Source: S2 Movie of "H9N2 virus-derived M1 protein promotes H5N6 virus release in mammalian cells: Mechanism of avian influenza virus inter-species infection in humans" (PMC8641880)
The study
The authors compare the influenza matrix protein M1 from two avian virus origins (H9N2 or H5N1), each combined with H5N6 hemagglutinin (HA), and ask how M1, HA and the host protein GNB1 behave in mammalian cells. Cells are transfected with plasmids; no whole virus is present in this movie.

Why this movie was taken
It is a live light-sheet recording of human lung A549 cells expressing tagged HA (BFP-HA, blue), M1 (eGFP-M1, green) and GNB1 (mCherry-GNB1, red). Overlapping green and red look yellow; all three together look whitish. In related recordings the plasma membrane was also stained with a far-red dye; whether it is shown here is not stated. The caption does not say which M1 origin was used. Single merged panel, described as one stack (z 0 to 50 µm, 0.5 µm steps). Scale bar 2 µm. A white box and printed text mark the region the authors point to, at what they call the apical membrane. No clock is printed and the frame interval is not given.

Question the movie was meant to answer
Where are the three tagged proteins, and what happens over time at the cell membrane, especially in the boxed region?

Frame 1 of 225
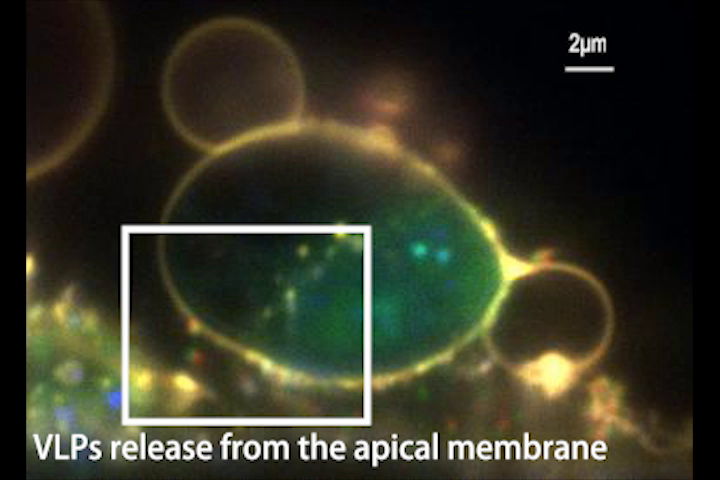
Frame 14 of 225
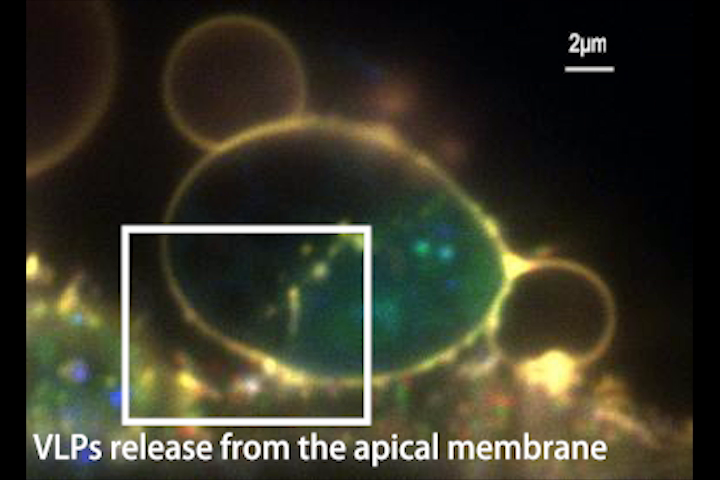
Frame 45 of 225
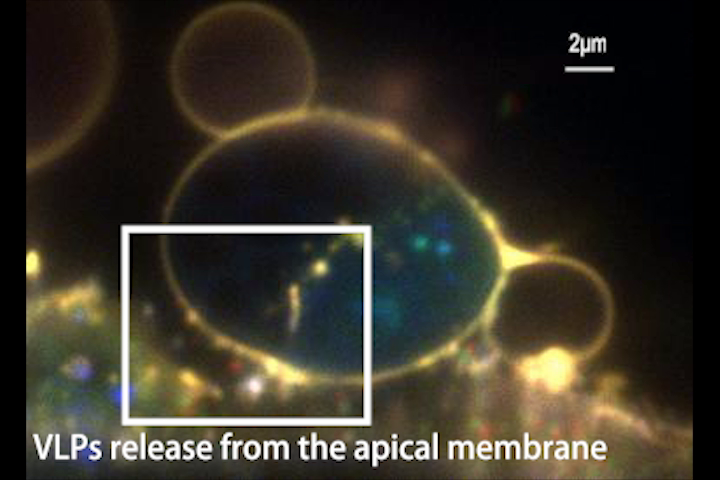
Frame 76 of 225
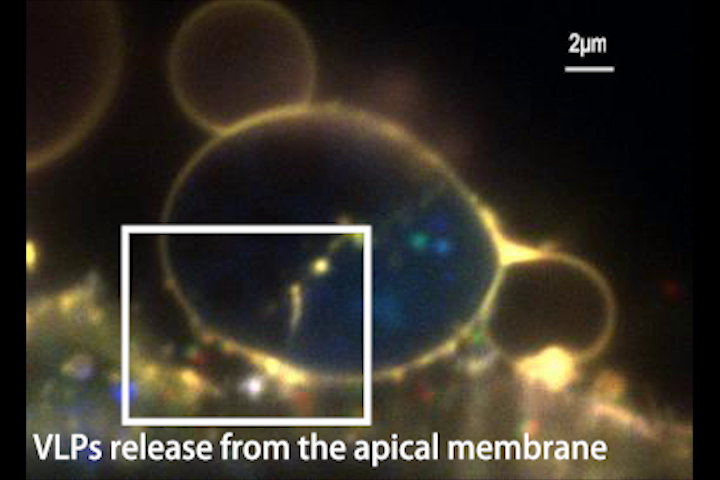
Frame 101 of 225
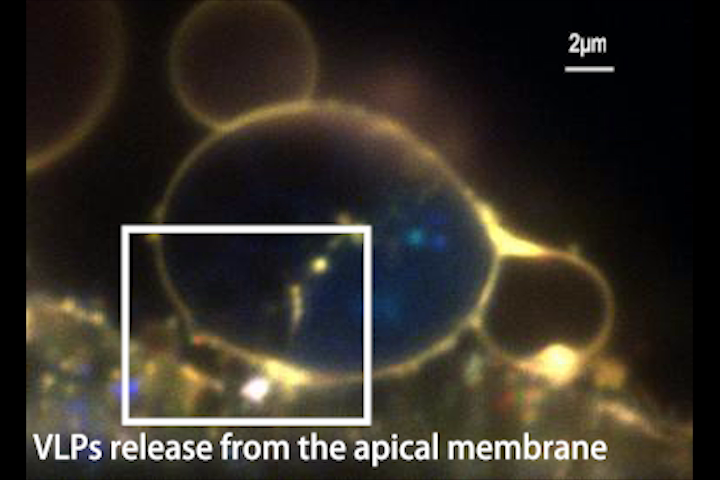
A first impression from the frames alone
M1 falls in the oval's interior while free bleb rims keep, or shift slightly toward, M1 relative to GNB1. Seen: diffuse M1 in the oval falls by about half by frame 76 and about two-thirds by frame 220, while the HA haze persists. The free bleb rims start GNB1-weighted and by eye become somewhat more balanced. The oval's right flank starts M1-weighted and loses that excess. Known: one uniform eGFP bleaching rate should lower M1 relative to GNB1 everywhere, unless mCherry bleaches as fast or M1 is replenished. Inference: soluble M1 may leak from a permeabilised oval while membrane-bound M1 is retained, or M1 may redistribute along connected membranes. Some of the M1 excess at the flank may only be interior haze overlapping the rim. No transfer is seen directly.

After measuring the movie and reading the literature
Green haze fades while membrane outlines keep green
In one recording, diffuse green signal inside one swollen cell region fell by about half while blue stayed and nearby bleb outlines kept most of their green, which could be fading of the label plus shared signal at the membrane or true loss of loose viral protein, and the movie alone cannot tell these apart.

The tests that would settle the cause, eGFP-only cells, raw channels and a dye that enters only broken cells, cannot be run on this movie. What follows is a measured contrast in one oval and three free blebs, with its cause untested.

The file's 225 frames contain 36 distinct images. Green haze in the oval falls from 81 to 45 by frame 76 and 36 at the end; after removing the part that follows red, 73% is lost. Blue in the same place does not fall. The haze fades mostly in place and never spreads to the dark side of the lumen.

The free bleb rims behave differently. Their raw green-to-red ratio is kept in three of three. Background-subtracted ratios creep up, clearly in two, but net green falls in all three, so the blebs do not receive the missing M1. Had all rim green faded like the haze, the ratio would have collapsed to about a quarter; I planted that change and the measurement found it. The oval's left rim does lose some ratio, and the M1-rich right flank is mostly, not wholly, haze lying over the rim.

Why? Fading of the label explains the haze's exponential loss, the similar loss in a second cell body, and the loss of green from two HA-containing puncta. But one fading rate for all structures is ruled out: rims keep most of their green, the second cell fades more slowly, one punctum keeps about 70%, and two others gain green along with blue. Bleaching therefore needs a second assumption, that rim green is largely tied to red. The two colours do become nearly the same picture everywhere (correlation 0.917 to 0.987), but true M1-GNB1 assembly predicts that too, and red-only blebs in the paper's H5N1 panel argue against simple spill-over.

I commit to bleaching plus shared rim signal at about 45%. A leak stands at 15% and internal capture at 10%; the one-sided haze and the second cell weigh against a leak from the oval alone. Transfer to the bleb rims is contradicted.

The passages read from the source paper do not discuss this, and none of its viewed figures plots it. The only other movie is a rendering. The nearest opened papers cover bleaching of these labels and leakage from apoptotic bodies. The practical lesson is limited: in this movie, yellow rims should not be read as an independent measure of M1 without single-colour controls.

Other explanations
1. Diffuse M1 leaks from a permeabilised oval while bound M1 stays: about 15%. For: haze lost much more than rim green; HA haze persists. Against: the lower-left cell also loses green; the haze stays on one side of the lumen, unlike a freely mixing pool; no rupture seen. Untested: dye entry.

2. Diffuse M1 is depleted by capture into structures inside or moves out of the section: about 10%. For: two central puncta gain green (4 -> 18, 12 -> 24). Against: they gain blue too, so arrival or focus of the whole structure explains it; two cyan puncta lose green. No flow is seen.

3. M1 moves from the interior or flank to the free bleb rims: about 3%. Against: net rim green falls in 3 of 3 blebs. The small background-subtracted ratio rise comes from red falling slightly faster.

4. Haze is fast-fading autofluorescence, not M1: about 12%. Not separable without untransfected cells.

5. Drift, focus or display scaling: about 10%. Drift is real (upper-left bleb rises about 37 px, radius 66 -> 72 px) and helps explain parallel dimming of its three colours. Against as cause of haze loss: blue haze in place is kept, background is stable (G 2 -> 3) and interior red is flat.

6. Other or mixed: about 5%.

On shared rim signal: four drifting specks each show a displaced red and green image, G/R of peaks over background 0.67-1.54. Pairing was by eye, and true co-assembly predicts this equally.

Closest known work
- PMC8641880 (source; passages and figures opened): same movie, reports M1/GNB1/HA overlap at the membrane. Differs: no intensity or ratio over time found.
- PMC12148025 (passages opened): nearest for the fading itself; green proteins bleach as single exponentials in live cells, and EGFP and mCherry have similar half-lives (23 and 21 s) on its microscope. Differs: no membrane-versus-interior contrast, no viral protein.
- PMC7871415 (passages opened): bleaching lowers intensity with unchanged protein amount.
- PMC12401683 (passages opened): nearest for a leak; apoptotic bodies lyse and release contents via NINJ1, shown with LDH release and dextran entry. Differs: other cells, no M1, tests absent here.
- PMC9698905 (passages opened): M1 co-clusters with HA and PIP2 at the plasma membrane, with bleed-through correction. Differs: no interior loss followed.
- PMC3557157 (opening only): quantifying fluorescence loss in photobleaching; method.
Left as new: only the unexplained contrast in this one movie, haze losing 73% of its green excess while free bleb rims lose 18-40% of net green.

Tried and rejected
- One uniform eGFP bleaching rate for haze and rims: rejected by the injection control and by slower loss in the second cell.
- Equal EGFP and mCherry bleaching as the whole answer: rejected, because absolute rim green is largely kept.
- Rim gain of M1: net green falls in 3 of 3 blebs.
- Flank excess as wholly haze overlap: too strong; a late residue remains in 2 of 4 bands.
- Puncta as uniform support for fading: rejected, results are mixed. The automatic list in a check also contains merged tracks and spots at the drawn box, so I give no overall rate.
- Fading green as a cause of a rising M1-HA correlation like Fig 3C: green-blue Pearson does not rise (0.953 -> 0.910 -> 0.946).
- Clipping: bleb rims peak at about 50-105; the bright neck and aggregates were not used.

